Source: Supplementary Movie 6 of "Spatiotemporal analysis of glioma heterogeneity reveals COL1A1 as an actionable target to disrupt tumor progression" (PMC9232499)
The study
The authors examine how cells are organised and move in high-grade gliomas, using mouse tumour models, human tissue, live brain-slice explants and imaging in living mice.

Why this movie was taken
It is one of a set (Movies 5 to 9) filmed at the tumour border, where tumour meets normal brain. Mouse NPA glioma cells (NRAS-G12V, with p53 and Atrx knocked down) expressing GFP (green) were implanted in the striatum of mT/mG mice, whose cells carry membrane tdTomato, so host brain tissue is red. About 19 days later the brain was cut into 300 µm slices, kept alive in culture and filmed by confocal microscopy, in a plane within the slice. No drug treatment is described for this movie. Single panel, two colours merged. Images were taken every 10 min; the supplement gives 186 cycles for this set, but this file has 140 frames, so its exact time span is unsure. No clock is printed. Scale bar 100 µm.

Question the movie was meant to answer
How do glioma cells move at the border with normal brain, and does their movement differ between areas?

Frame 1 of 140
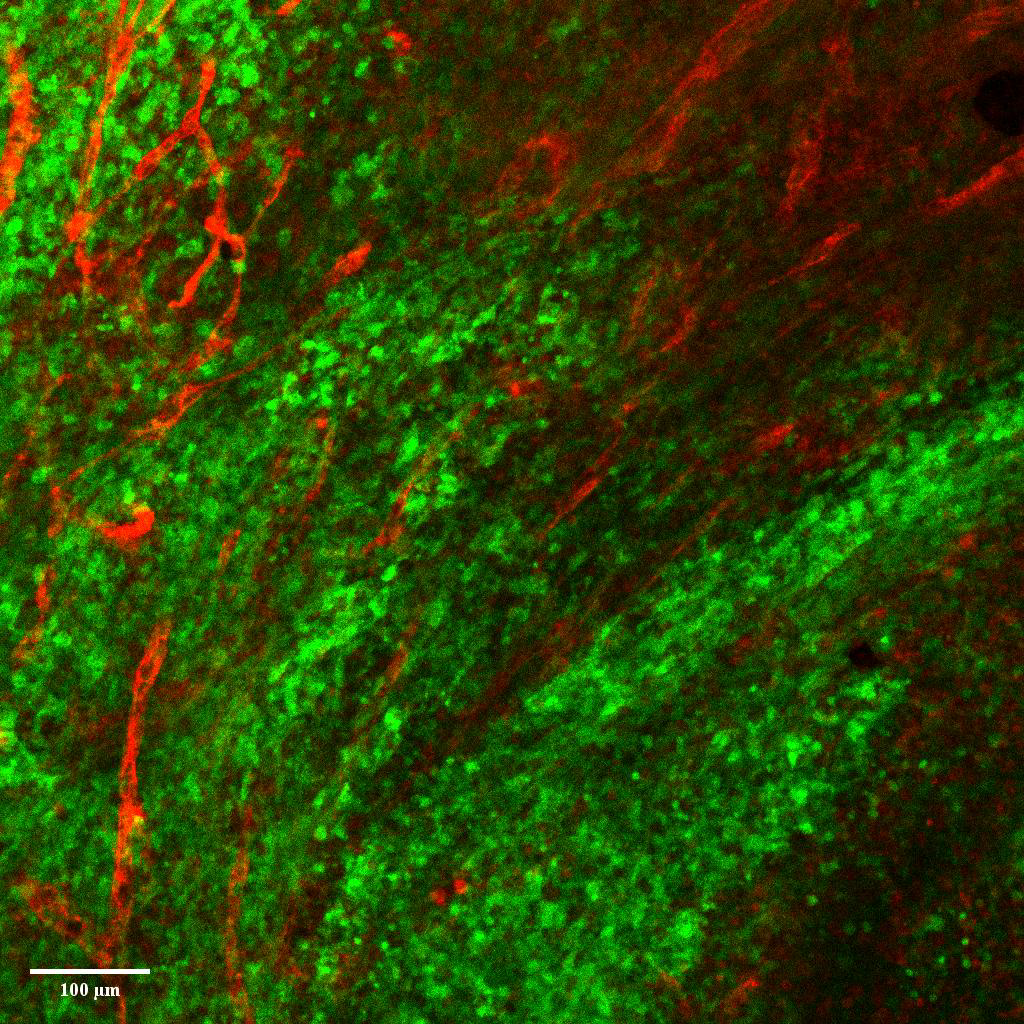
This living brain slice holds an invasive tumour front: NPA glioma cells, marked by GFP, have spent about 19 days pushing into host striatum, where membrane tdTomato marks every host cell. The brightest host structures are branching tubes, almost certainly blood vessels, whose endothelium and wall cells pack much membrane together; the dim haze between them is probably neuropil and glia. The vessels are most likely no longer perfused, so they can act as scaffold and matrix but not as supply. NRAS-G12V drives growth and motility signalling, while loss of p53 and Atrx weakens checkpoint and genome control. In other glioma work, cells invade singly or as streams, along vessels, white-matter tracts or one another; human glioma stem cells placed in mouse striatum followed its axon bundles (PMC6503361).

The border is already uneven. Glioma cells crowd around vessels at the upper left as mostly rounded bodies, and pack densely at the lower centre. Between these, a compact band of cells runs obliquely toward the right edge, roughly parallel to several nearby vessels, which suggests a shared tissue grain, perhaps a fibre tract. Host tissue at the upper right and lower right holds few GFP cells, so no single straight front exists. One frame shows alignment, not motion; the coming frames test whether these areas flow, mix or stay put.

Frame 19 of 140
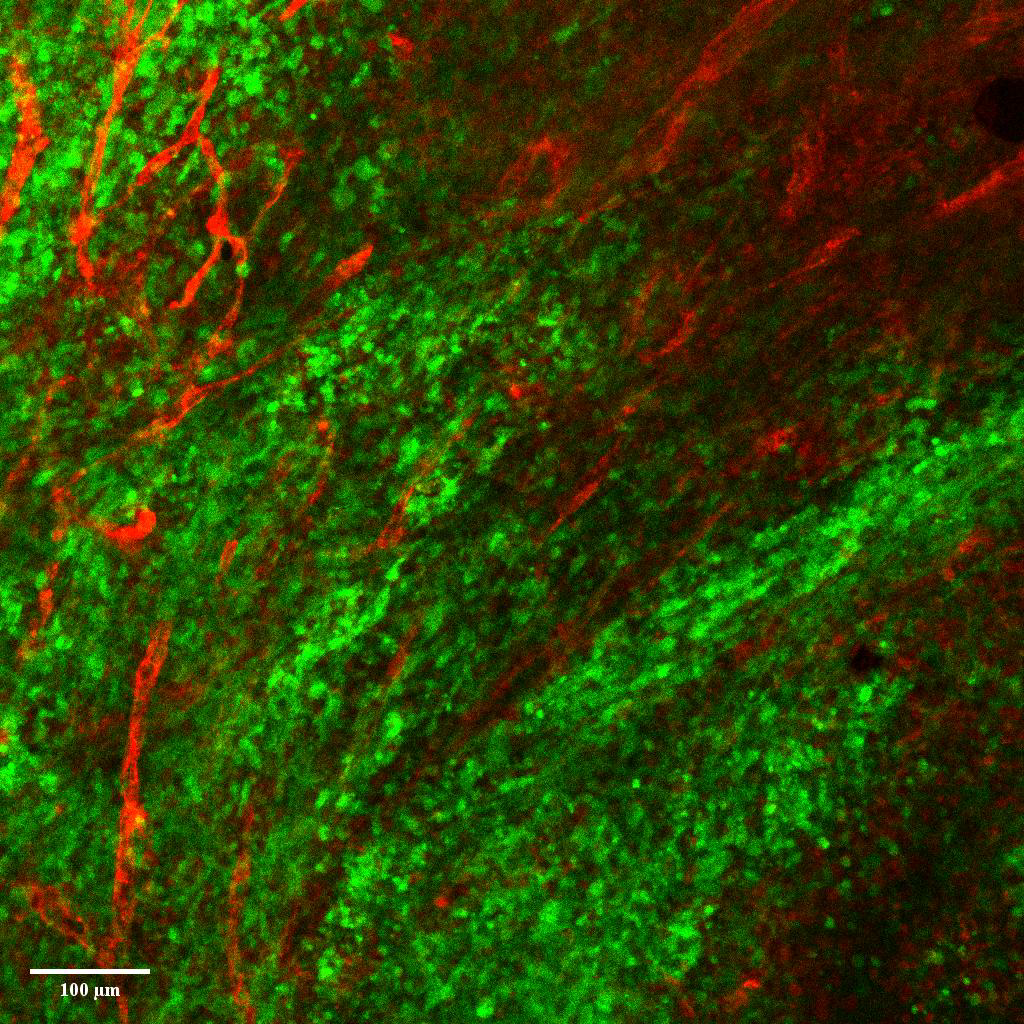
Over these three hours or so, the oblique band gains order: its glioma cells start as a fairly lumpy mass and, from about the first hour, resolve in the band's middle into slender bodies lying in parallel. Such stretching usually means cells are polarising, with actin-driven protrusion at one end and myosin contraction at the other, probably guided by fibres and neighbours. Their bright bodies mostly shift only 1 to 2 µm/h with hardly any net direction, so alignment is appearing without flow. A slight change of focal depth could add to the effect. Below the band, shorter cells shuffle at similar speed without a common axis, and one of two rounded tdTomato host cells there disappears, probably by leaving the plane.

The largest movement is in the host-rich lower right. Host tissue and the GFP cells scattered in it slide together by nearly 20 µm, away from the small dark void and past the dense tumour, which stays put; they start near 10 µm/h and slow. Because host and tumour cells move as one, the slice is probably relaxing mechanically and carrying these cells passively, so this isn't invasion. The vessels elsewhere shift only a few micrometres.

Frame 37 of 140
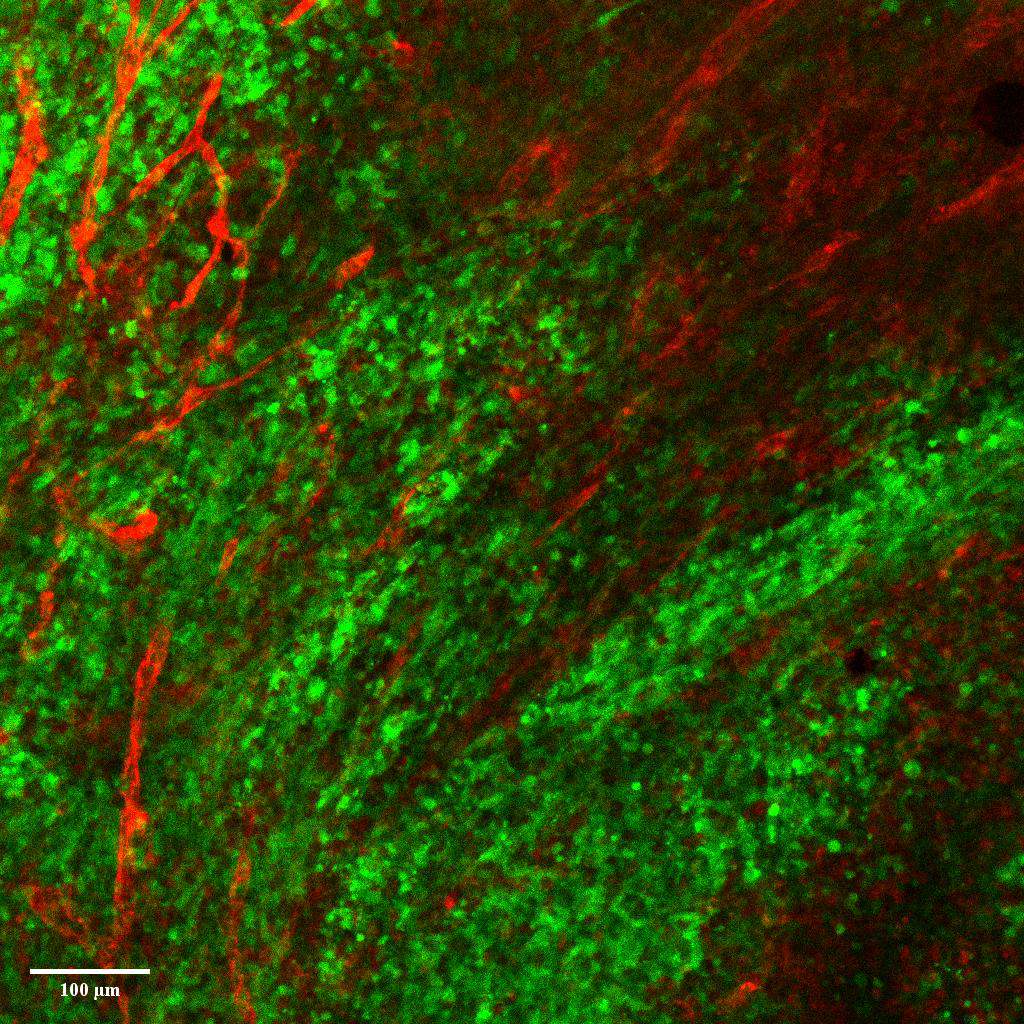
A single glioma cell at the top border makes a discrete step into host-rich tissue. Its body sits still for the first half hour, with a faint process ahead of it; then, between about 3.5 and 4.5 h, its GFP moves roughly 30 µm forward, parallel to a nearby vessel and away from the upper-left tumour, leaving a dim remnant. This resembles the two-step migration of young neurons, which extend a leading process and then pull the cell body along (PMC7490296). A second cell entering the plane as the first leaves is possible, but the quick hand-over favours one moving cell.

The oblique band, in contrast, keeps its corridor and shared axis while its cells rearrange only locally: most bright bodies shift 1 to 2 µm/h, and some change shape or leave the plane. Persistent alignment favours a lasting cue, such as fibres or cell contacts. Below it, short cells form clusters that loosen and re-form without a common axis, though a small, bright, round body stays put, perhaps non-motile or dying. In the lower right, host tissue and its GFP cells slide together by another 10 µm, more slowly than before.

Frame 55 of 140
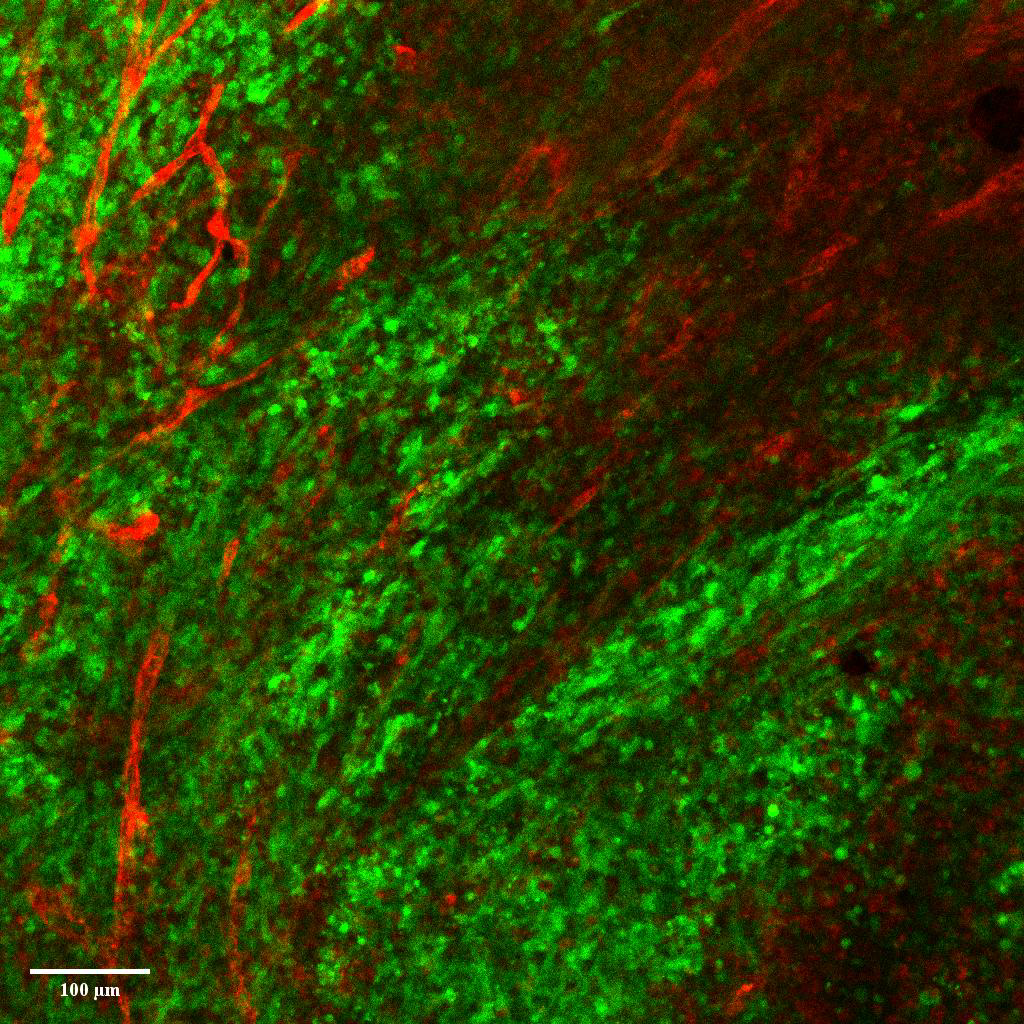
The oblique band loosens inside without moving as a whole. Its fairly continuous mass separates into slanted clumps and slender files with gaps between them, while its margins hold, most sharply on the host-rich side. The bodies that can be followed mostly move little more than 1 µm/h, some each way along the axis, so neighbours are probably adjusting contacts and shape more than streaming past one another. One cell is an exception: a bright, rounded body at the upper margin settles into the band and shifts about 15 µm toward the tapered lower end over roughly two and a half hours. Most cells are confined at this stage, but not all are immobile.

Below the band, neighbours rearrange around the small round body, which remains fixed as the short chain beneath it breaks into separate dots, strengthening the non-motile or dying reading. The slender cell at the top border, after its step, now stays parked and drifts only with the tissue around it, as if pausing between steps. In the lower right, the slide of host tissue with its GFP cells keeps slowing. The host-rich areas show no clear tumour advance.

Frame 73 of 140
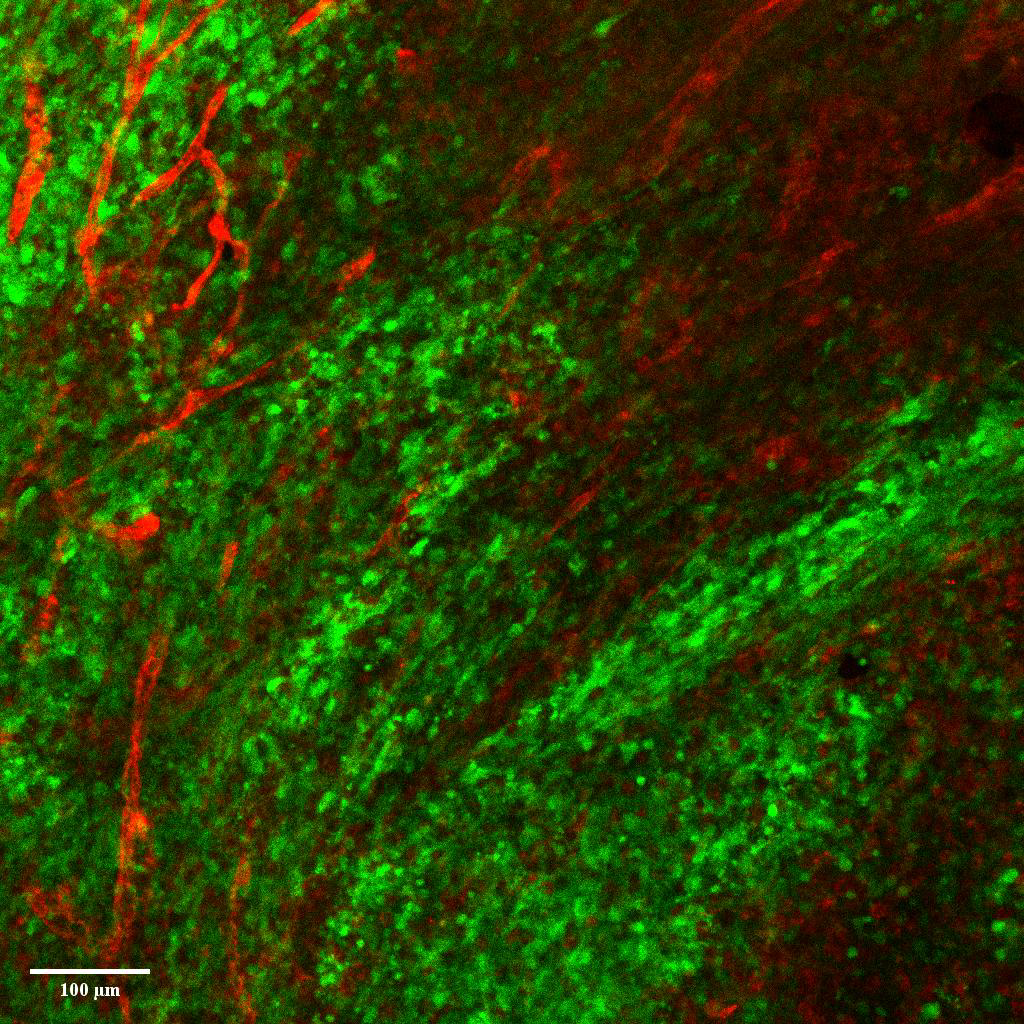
The oblique band's glioma cells become a little better aligned while moving little. The coarse clumps seen three hours ago give way to finer, slit-separated files along the same axis, and the bright body at the upper margin shifts further by about 10 µm, draws out among its neighbours and stands out less. The earlier loosening therefore looks like local repacking rather than the start of dispersal. Lasting guidance and adhesion between neighbours would explain cells that stretch and settle in place; no net flow is seen.

Below the band, glioma cells follow no shared axis. Beside the small dark void, scattered cells condense within about an hour and a half into a short column set across the band's direction, and it persists. They may be clustering around a local surface or the void's edge, although cells rising into the plane could contribute. The fixed round body stays in place, and a smaller one just beneath it also holds still, so a non-motile, possibly dying, minority sits among the rearranging cells. The lower-right host tissue creeps on more slowly with its GFP cells, and the host-rich areas show no clear tumour advance.

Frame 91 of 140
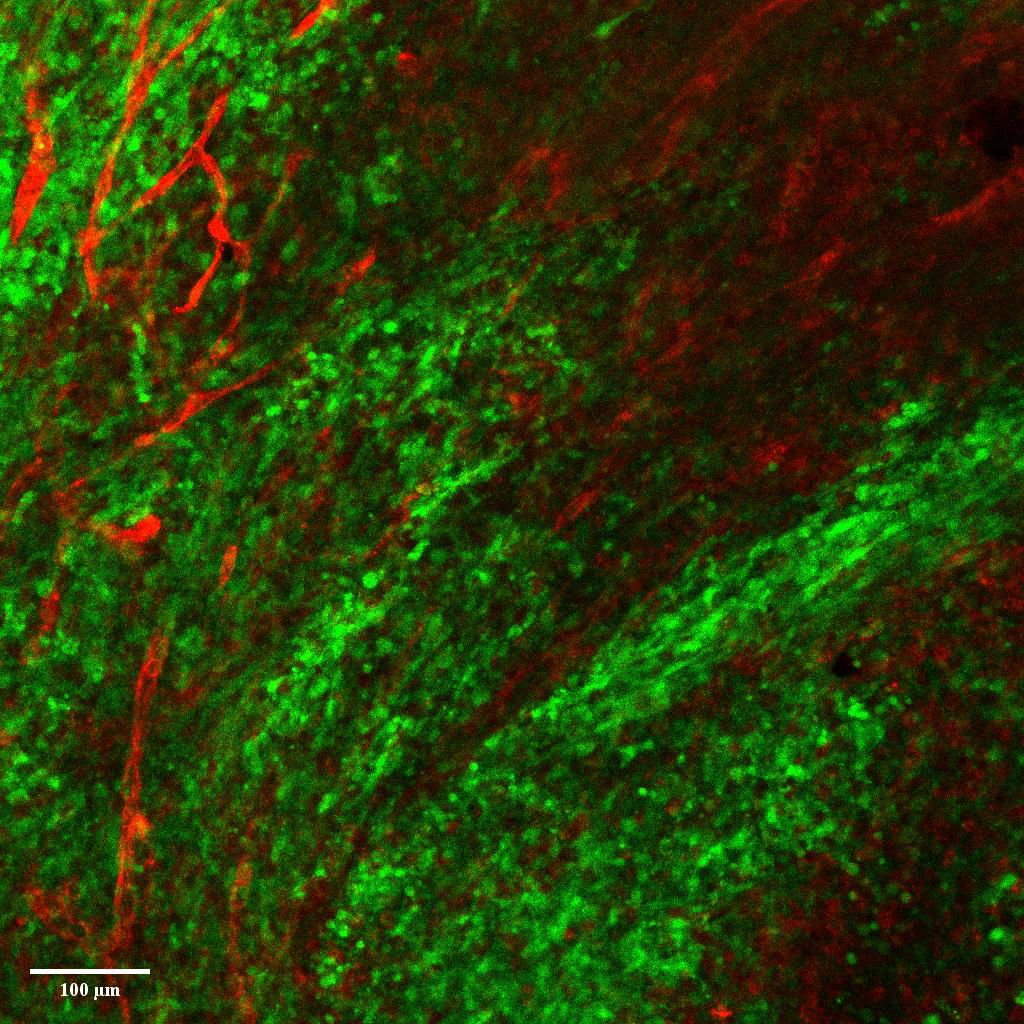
The oblique band goes on aligning while its glioma cells slow down: their typical movement is now about 1 µm/h, below the 1.4 µm/h of the first hours. The files keep the same axis and corridor, and the tapered lower end, already marked by a line of small round cells, doesn't advance. Order and motion are therefore parting: cells seem to settle into stretched positions rather than being drawn out by continued sliding. Firmer contacts or matrix could hold them; long culture and light exposure could also lower motility.

Below the band, the shorter cells also slow but still reshuffle without a shared axis, so the contrast in alignment has lasted. The column beside the void loosens in its lower part while its top remains. The small body beneath the fixed round one fades within about an hour and a half, and near the end the fixed body itself dims and loses its round outline. They may be breaking up or leaving the plane, so they aren't a lasting non-motile group. The slender cell at the top border is still parked, the lower-right slide has nearly stopped, and the host-rich areas show no clear invasion.

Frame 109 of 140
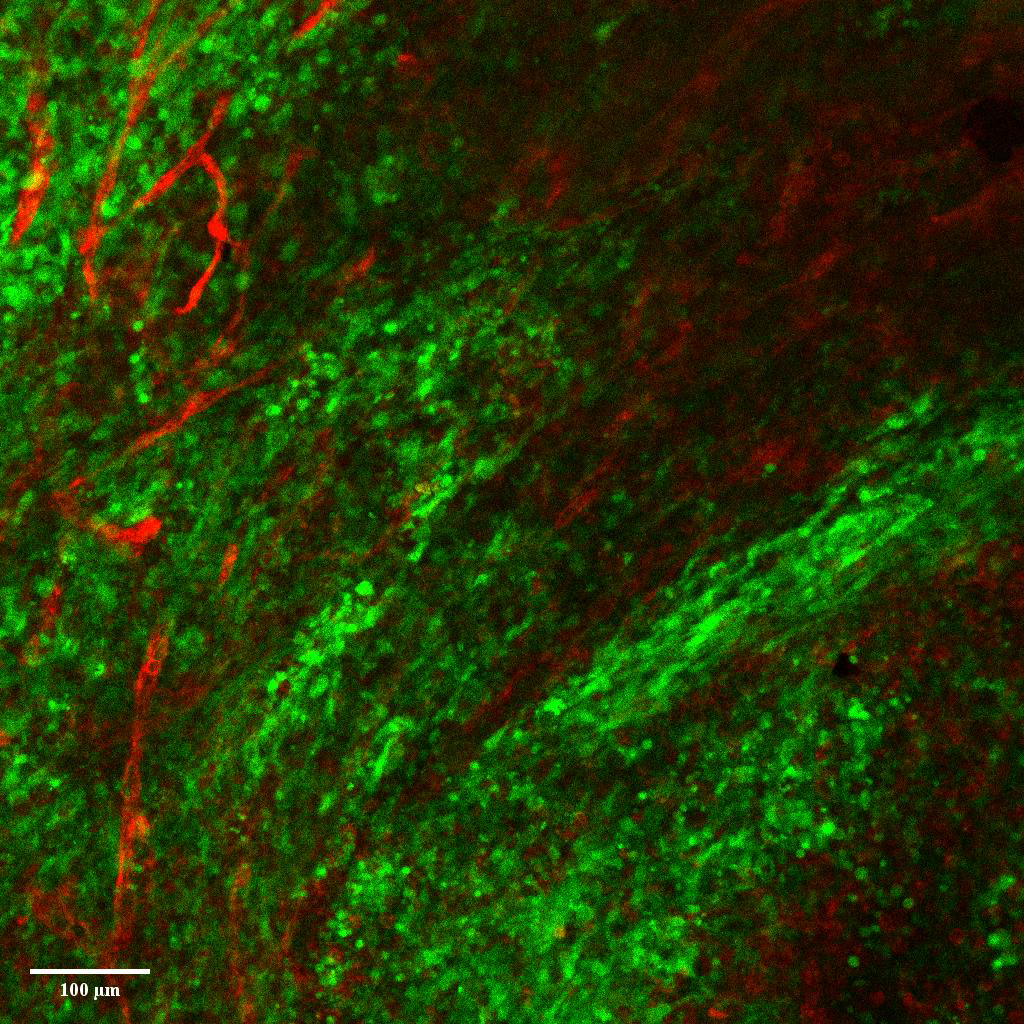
The oblique band approaches its most ordered state of the film so far, with glioma cells in clearly separate files that hardly travel. A thin, beaded chain, already faint along the host-rich margin, stands apart more sharply from the main mass, and clearer slits open inside the band. Near the tapered lower end, round cells that were lined up draw together into a bright knot, which then lingers. Neighbours probably contract or adhere locally here; nothing shows cells arriving in a flow.

Below the band, glioma cells keep rearranging without a common axis, but more slowly. The long-fixed round body fades from view, and an elongated bright profile roughly 45 µm away condenses into a new, larger round body that stays put. A cell rounding up for death or division could look like this, but no daughters appear. More cells here may be small and round, though the rise is slight. At upper left, a vessel side branch fades faster than its neighbours, so a slight tilt or depth change probably adds to general dimming. The slender cell at the top border shortens and dims, and shows no deeper invasion.

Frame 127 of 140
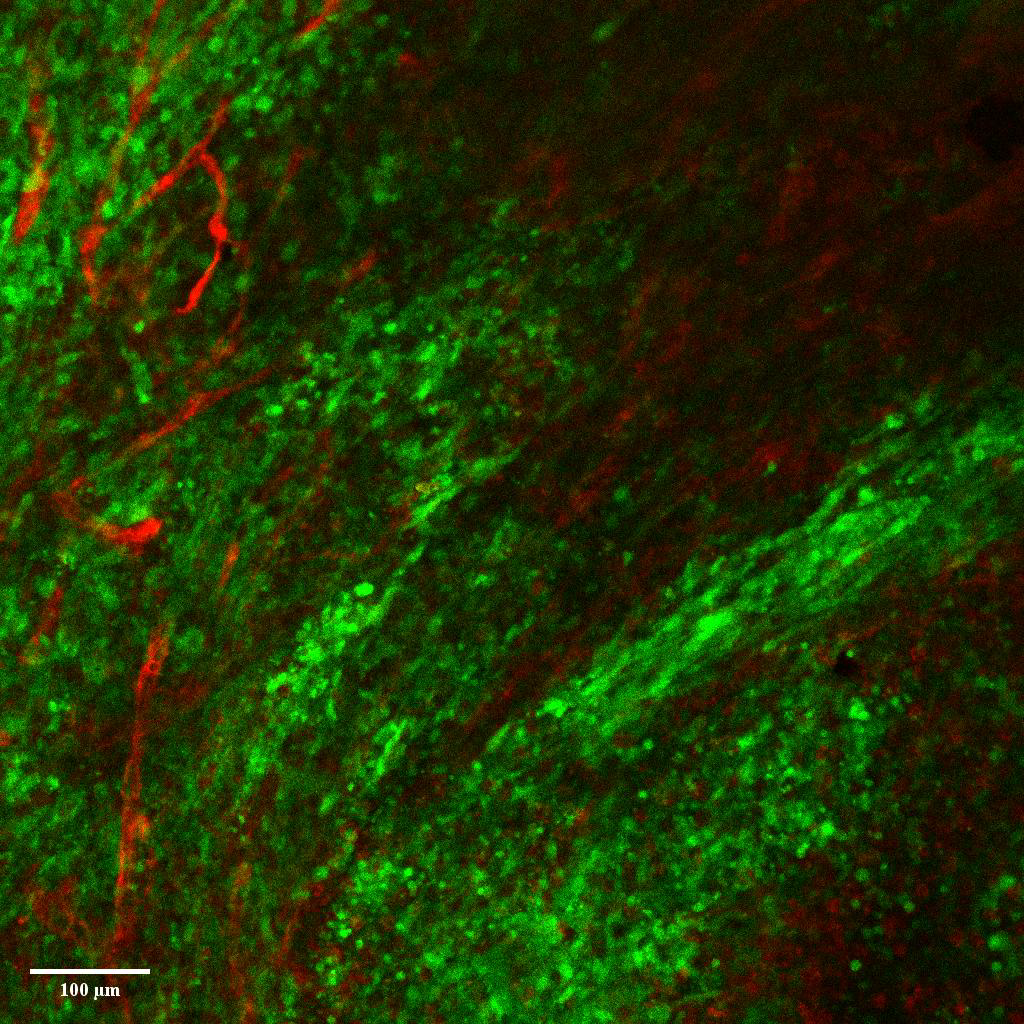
The oblique band's glioma cells are close to stationary: typical movement, about 0.6 µm/h, is hardly above that of the host structures around them. The files stay aligned, although slits in the middle become less distinct as a patch there keeps brightening relative to its surroundings, while the knot at the tapered lower end stays put. Local bunching could brighten the patch, as could cells overlapping in depth as the image softens. What persists now is the arrangement rather than active rearrangement.

Between the band and the vessels, a smaller cluster now sends a thin process or slender cell along the same axis toward the aligned cells above it, narrowing the gap. A few cells can therefore still extend, and the tissue grain probably reaches beyond the main band.

Below the band, cells remain short, often round and unordered, and the newer round body persists. Glioma cells around the upper-left vessels mostly change shape locally, with a beaded pair becoming one slender profile. The top-border cell dims further and its outline softens without moving on, so it may be sinking out of the plane.

